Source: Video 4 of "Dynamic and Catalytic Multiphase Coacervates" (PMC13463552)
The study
The authors mix three polymer pairs (DEAE-dextran/CM-dextran, pLys/pAsp and polyhistidine, pHis/pAsp) into cell-free droplets with several coexisting liquid phases, and test how pH affects their organization and chemistry.

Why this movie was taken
To follow the two negatively charged polymers, CM-dextran and pAsp, while pH changes. Urease in the sample (0.2 mg/mL, unlabelled) converts added urea (5 mM) to ammonia, raising bulk pH from about 4.7 to about 6. Confocal fluorescence, one merged panel: CM-dextran red, pAsp green, pHis blue; yellow means red and green overlap. pLys and DEAE-dextran are present but not among the listed labels. Black areas have little signal from any label. White arrows are the authors' marks, pointing to phases. Printed clock in minutes, frames about 2 min apart, about 1 h in total; scale bar 10 µm.

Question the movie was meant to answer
Do CM-dextran and pAsp change location among the phases as pH rises, and if so when and where?

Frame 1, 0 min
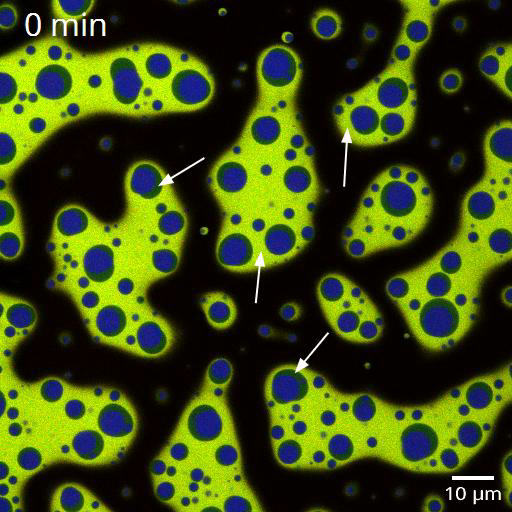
These droplets contain no cells. Oppositely charged polymers pair up and separate from water, and because the pairs mix poorly, several liquids coexist, much like the nested compartments of a condensate such as the nucleolus. Partitioning depends on charge: near pH 4.7 histidine side chains (pKa about 6) are mostly protonated, so pHis is a polycation, while most carboxylates on pAsp and CM-dextran are already negative. Urease will make ammonia from urea and raise the pH, stripping charge from pHis and adding some to the polyanions, while pLys stays cationic. The test is whether the two polyanions then change partners.

At the start, CM-dextran and pAsp share the outer host phase, where their signals overlap fairly evenly. The cation holding them there is unlabelled. The authors report that near this pH CM-dextran sits mainly in an outer pLys-rich phase and that a DEAE-dextran-rich outer phase is absent, so pLys is the likelier first partner. pHis is concentrated in round inner droplets, many partly wrapped by a third phase with faint pAsp signal and little CM-dextran or pHis, probably a second pLys-rich liquid. The pHis cores show little of either polyanion, although pHis needs a counterion, so weak pAsp there could be hidden in the merge. The crescent shape of the third phase indicates partial wetting of the cores. The elongated, necked hosts look like fused droplets that have not rounded up. The arrows mark the host phase and the crescents.

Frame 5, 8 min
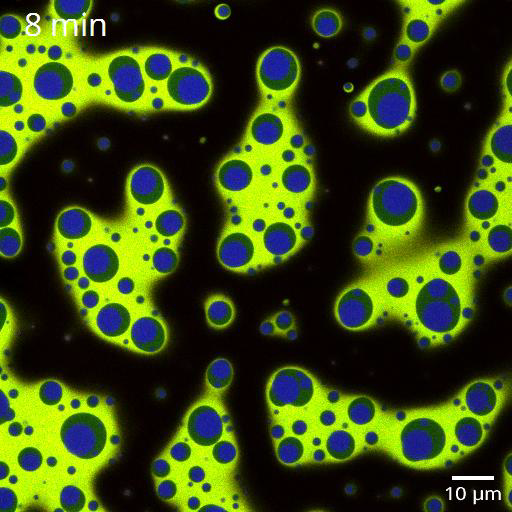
The third phase is growing at the host's expense as the droplets coarsen, while CM-dextran and pAsp have not visibly changed partners. Between 0 and 8 min the third phase widens its share of the plane three- to fourfold and the host loses about 15%, while the total pHis core area hardly changes. Crescents thus nearly enclose their cores, although some cores still touch the host, so wetting remains partial in places. Growth of a probably pLys-rich liquid while the host shrinks suggests that pLys is being sorted out of the host as pH rises, though pLys is not labelled here and host liquid may also move out of plane. Both polyanions still overlap in the host, and the third phase keeps only faint pAsp.

Fusion reduces interfacial area alongside this. Neighbouring hosts joined by 2 min, and their inner droplets then merged. The third-phase shells fuse readily, but pHis cores can lag: two cores have shared one envelope since about 2 min without becoming one, probably because the shell liquid between them drains slowly or pHis is viscous. Elsewhere, clustered cores have given way to a single large one.

The host signal has brightened by roughly a tenth. Tighter pairing that expels water could do this, but so could a pH-sensitive dye. The dim bridge between merged hosts probably marks host liquid thinning or leaving the focal plane.

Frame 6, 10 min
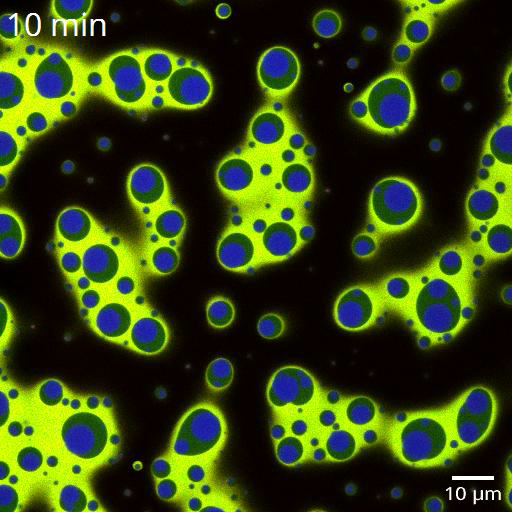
The third phase keeps growing, by about a third in two minutes, and is fusing faster than the pHis cores inside it. In several hosts, neighbouring wrapped cores now share one envelope, with elongated or tapered outlines showing that the merged shells have not yet rounded. Their cores stay separate, as does the pair enclosed since about 2 min. This strengthens the case for slow shell drainage or viscous pHis. A small free cluster has also become one wrapped droplet.

The host liquid loses a further eighth or so of its area and is withdrawing from the spaces between inclusions. The dim bridge joining two hosts has gone, other necks have narrowed, and a gap is opening between two arms of another host. These hosts are therefore parting, at least in this plane. Transfer of host material into the third phase, host contraction or drainage out of focus could each explain this, and all would crowd inclusions together and promote fusion.

CM-dextran and pAsp still overlap in the host, and the pAsp signal within the third phase is no stronger than before, so changing phase volumes and shape precede any visible change of partners.

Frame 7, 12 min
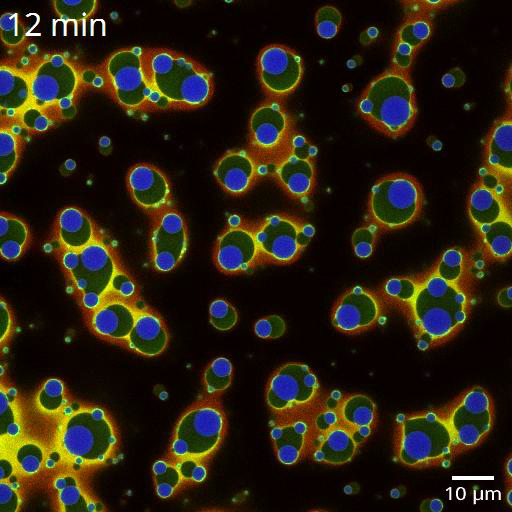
PAsp and CM-dextran have begun to separate, in a switch that took no more than about 2 min. The host has lost much of its pAsp signal, most strongly at its margins, and is now dominated by CM-dextran. Overlap persists between crowded inclusions, and thin pAsp-rich rims line shells and cores. This pattern suggests that pAsp is leaving from the outside inward, or collecting at interfaces. Its destination is unclear: shells look dimmer and cores show no obvious gain. CM-dextran signal has also fallen, so the host is probably loosening. Dye response or display scaling could contribute to the dimming, but not easily to the uneven ratio.

Wetting changed too: pHis cores have moved from inside the third phase to its edge, and free droplets are now two-lobed. Changing charge has probably made core–shell contact less favourable. More shells fused, yet their cores sit at opposite ends, so wetting preference, rather than just the slow drainage or viscosity I proposed, may now keep cores apart. Hosts also continued to part.

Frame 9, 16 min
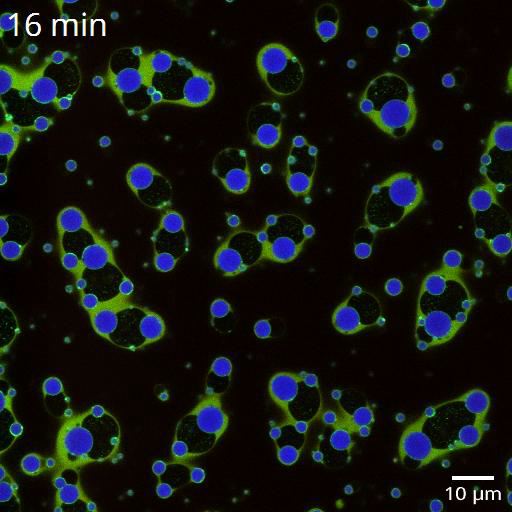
The two polyanions finish separating and then partly reunite. By 14 min the host keeps more than half of its 10 min CM-dextran signal but only about an eighth of its pAsp, so pAsp now favours the third phase and thin rims on the pHis cores. That phase is no more concentrated in pAsp than at 10 min, having recovered from the 12 min dip; its visible area, however, has about doubled. It can therefore have taken in some of the pAsp, but not all that the host lost; the rest may have gone to the bulk or out of plane, or its dye may have dimmed. By 16 min pAsp has largely left the third phase, which is now nearly unlabelled apart from tiny specks, and its signal in the remaining host has risen several-fold, beside falling CM-dextran. Display scaling cannot easily explain this reversal.

The host loosens as the polymers separate, rejoining some neighbours, then shrinks into collars around pHis cores and thin films over the third phase, releasing some cores. In the companion movie with labelled pLys, rounded pLys-rich compartments beside the pHis cores persist through the pH rise, while a CM-dextran-rich, pLys-poor host forms outside them and then dims. The dark compartments here are therefore probably pLys-rich liquid drained of pAsp, and the host is probably now held by DEAE-dextran. The specks may be pAsp-rich liquid separating inside. pHis cores stay round, with pAsp visible mainly at their rims.

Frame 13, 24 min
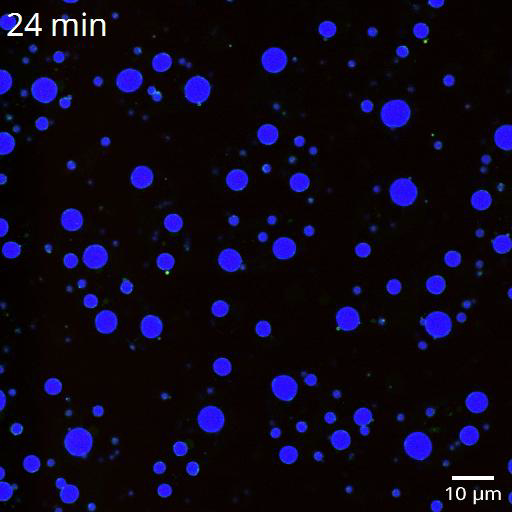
Both polyanions have nearly vanished from view, leaving pHis droplets as the only prominent phase. Between 16 and 18 min the host collars and films fade across the field, while pHis cores remain sharp and almost in place, which argues against focus loss. CM-dextran and pAsp show no matching gain in the cores, so they may have dispersed. The host may have dissolved, or it may survive as a liquid too poor in labelled polymer to see: in the companion movie with another CM-dextran label, the host dims about sevenfold by 24 min yet keeps its outline, and where DEAE-dextran is labelled its phase persists. Already by 24 min a very faint pAsp haze lies beside some cores, which also favours a surviving or returning host.

Salt from urea hydrolysis may screen the pairing that holds the polyanions, and dye quenching could add to the loss. Losing charge makes pHis less soluble, so its droplets can persist by self-association. Their diameter falls only about 5% from 10 to 24 min while their signal rises by more than half, so shrinkage alone cannot explain the brightening; recruitment of more pHis or a dye response probably contributes.

pAsp rims fade sharply. Faint specks mark some former third-phase sites at 18 min, then mostly fade, while a few brighter ones sit on cores. Any unlabelled pLys-rich liquid would be invisible.

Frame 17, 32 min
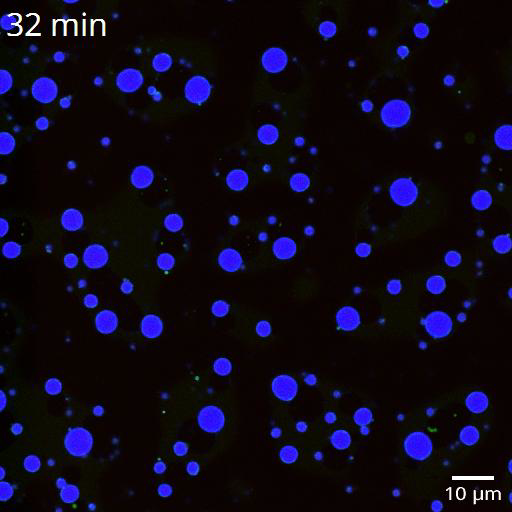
A faintly labelled host phase becomes visible around the pHis cores, and pAsp leads its return. From about 24-28 min a weak pAsp haze strengthens in rounded domains enclosing the same core clusters, with dark, third-phase-like compartments inside, and it levels off near 30-32 min. CM-dextran follows later: its signal in the same domains is barely above the surroundings at 28 min and still weak at 32 min. The host may have persisted with its polyanion signal below visibility, or it may have dissolved and re-formed. Cores holding their positions fit persistence, but they could simply rest on the glass; the companion movie, where the CM-dextran host dims without losing its outline, also favours persistence.

The polyanions are therefore probably re-entering one after the other, likely into a DEAE-dextran-rich liquid, as pH shifts the charge balance. Recovering dye emission could contribute, and the two labels may differ in how easily they are seen.

Some pAsp also collects as specks in the dark compartments, including an elongated patch that grows brighter, probably a small aggregate or condensed phase. pHis cores barely change in size or position, consistent with self-association.

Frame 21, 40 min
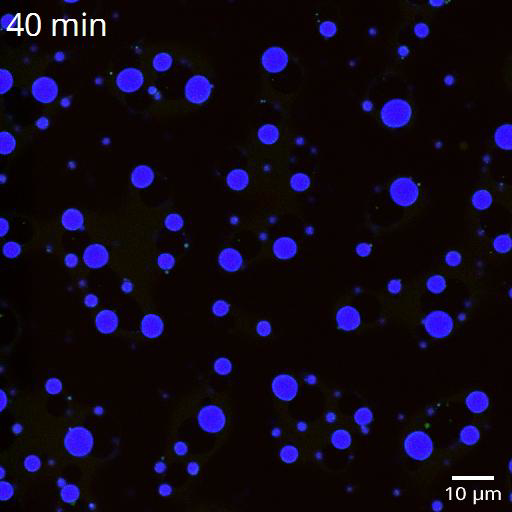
The host liquid persists and its makeup is shifting toward CM-dextran. Its signal, dominated by pAsp at 32 min, has a more even mix by 38-40 min, including in the two host regions the authors' arrows mark: CM-dextran roughly doubles above the surroundings while pAsp falls by about a third. Both polyanions therefore share the host again, probably with DEAE-dextran. The opposite directions argue against simple display scaling, although differing dye responses could contribute.

Host liquid is also being redistributed: beside one large core, a broad haze gives way to a thin rim around a dark compartment, and some isolated patches fade. The smooth, rounded outlines of these compartments fit the pLys-rich liquid that persists beside pHis cores in the companion movie, though pLys is not labelled here.

Many pAsp specks disappear, and the elongated patch becomes a compact spot, consistent with rounding or with an aggregate turning or dissolving. Large pHis cores stay put; the signal in the CM-dextran channel inside them has crept up by about 15% since 32 min, which could be slight uptake, bleed-through or dye response. Several small cores dim, through shrinkage or focus drift.

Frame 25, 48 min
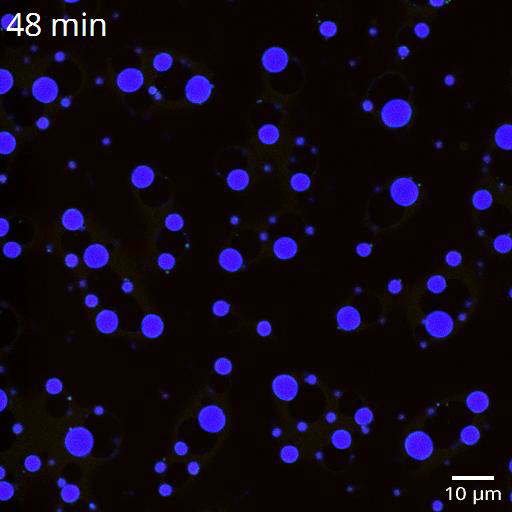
The host liquid is contracting into narrower bands and thin films around the dark compartments, and CM-dextran continues to gain in it slowly while pAsp drifts down, so the two are now about equally visible. A broad haze between the pHis cores of one large host draws back into a narrow strip along its edge by 44-48 min, while compartments beside several cores gain clearer, rounded outlines. Host liquid may be losing water as CM-dextran pairs more tightly with DEAE-dextran, or it may be draining around a separate liquid. The stable, smooth compartments fit a pLys-rich phase, but dilute vacuoles remain possible.

pAsp does not visibly return to these compartments: the compact spot is gone by 44 min, through dissolution or drift, and only a few specks remain. Two small droplets carrying mainly pAsp with some CM-dextran appear only at 44 min, so they probably drifted through the plane.

Large pHis cores neither move nor fuse, but the signal in the CM-dextran channel inside them rises by about a quarter since 40 min, more than the pAsp signal does. Small cores whose pHis signal is not clipped show the same trend, so simple bleed-through is not a full explanation; slow CM-dextran uptake or a dye response is possible. Redistribution in the host is much slower than the 12-18 min switches, which may mean that pH is levelling off.

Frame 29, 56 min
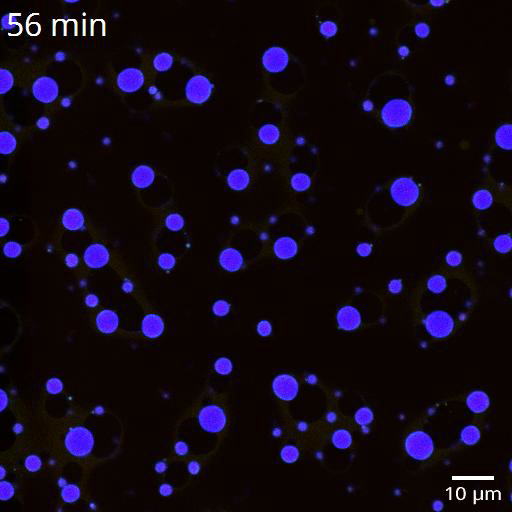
The host architecture is close to a steady arrangement, with CM-dextran and pAsp still sharing the faint host in about equal visible strength. The host continues to tighten slightly: its bands and films stand out a little more clearly around the dark compartments, including the strip along one large core cluster. Slow water loss as the polyanions pair more tightly, probably with DEAE-dextran, could explain this, although a small dye response could too.

The pHis cores hold their size and position, and neighbours do not fuse, consistent with self-associated or surface-anchored droplets. They are not unchanging, however: the signal in the CM-dextran channel inside them rises by nearly a fifth since 48 min and now far exceeds that in the host. This may be slow CM-dextran uptake, but the companion movie with a different CM-dextran label shows no such rise, so dye response or some bleed-through remains a serious alternative. The few pAsp-rich specks beside cores and compartments mostly stay in place, so they are probably pinned at interfaces rather than dissolving.

The near-standstill of the host fits a levelling pH. Urea may be running out, or histidine and the carbonate from urea hydrolysis may be buffering near pH 6; the movie cannot distinguish these.

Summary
Oppositely charged polymers form several coexisting liquids, and urease shifts their pairing by raising pH. At 0 min CM-dextran and pAsp share the host, whose cation is unlabelled (pLys is likelier than DEAE-dextran at this pH, from the authors' description), around pHis cores partly wrapped by a weakly pAsp-labelled, probably pLys-rich third phase. Until 10 min the third phase grows about fivefold in the plane while the host shrinks by about a quarter, but the polyanions keep their places. At 12-14 min they separate: CM-dextran dominates the host while pAsp is mostly lost from it and favours the third phase and core rims, and cores move to that phase's edge. By 16 min pAsp has largely left the third phase and overlaps CM-dextran in shrinking host collars. Host signal is nearly lost by 18 min, leaving pHis cores that are much brighter but only slightly smaller. From about 24-28 min a faint host reappears, first with pAsp and then CM-dextran, and tightens into films around dark compartments until its arrangement nearly stops changing by 56 min. Probably the pH rise slows, but pH was not imaged.

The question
Yes, both polyanions are redistributed, but the movie answers only partly. The clearest change is in pAsp: it leaves the host at 12-14 min, so that the third phase becomes the richer of the two, then leaves the third phase and returns to the host by 16 min. CM-dextran stays mainly with the host. Both then nearly disappear from view (18-24 min) and return faintly to the host, pAsp from about 24 min and CM-dextran from about 30 min, reaching similar visible strength by 48 min. Frames at 10, 12, 14 and 16 min show the switch; 24, 32, 40 and 56 min show the loss and staggered return. Whether the host dissolved or only dimmed is not settled here, but the companion movie with another CM-dextran label, where the host dims about sevenfold without losing its outline, favours dimming. The merge hides weak signal in the cores, no local pH is shown, and dye response was not controlled here.

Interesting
1. pAsp's preference for the third phase is brief and reverses. The third phase is no richer in pAsp at 14 min than at 10 min; the host's loss and the third phase's doubled area make the contrast. A narrow pH window may favour pLys, or the mixture may pass through a transient state. The reversal is fairly certain, its cause is not. Holding samples at fixed pH steps, with labelled pLys and DEAE-dextran, would separate these.

2. pHis cores brighten by more than half between 10 and 24 min while losing only about 5% of their diameter, so expulsion of water is too small an explanation; recruitment of pHis or dye response is likelier. Later, the CM-dextran-channel signal inside them roughly doubles between 18 and 58 min. It rises even in cores whose pHis signal is not clipped, but the companion movie shows no such CM-dextran gain, so uptake is only possible. Z-stacks, single channels, pH-insensitive dyes and FRAP would test this.

3. The dark compartments at 56 min lie beside the same cores that the third phase wrapped at 10 min, so host architecture may have survived while invisible. Persistent pLys-rich compartments in the companion movie support this. Confidence is moderate; surface-anchored cores could instead template re-formation. Label-free phase imaging through 18-28 min, with labelled DEAE-dextran and pLys, would decide.

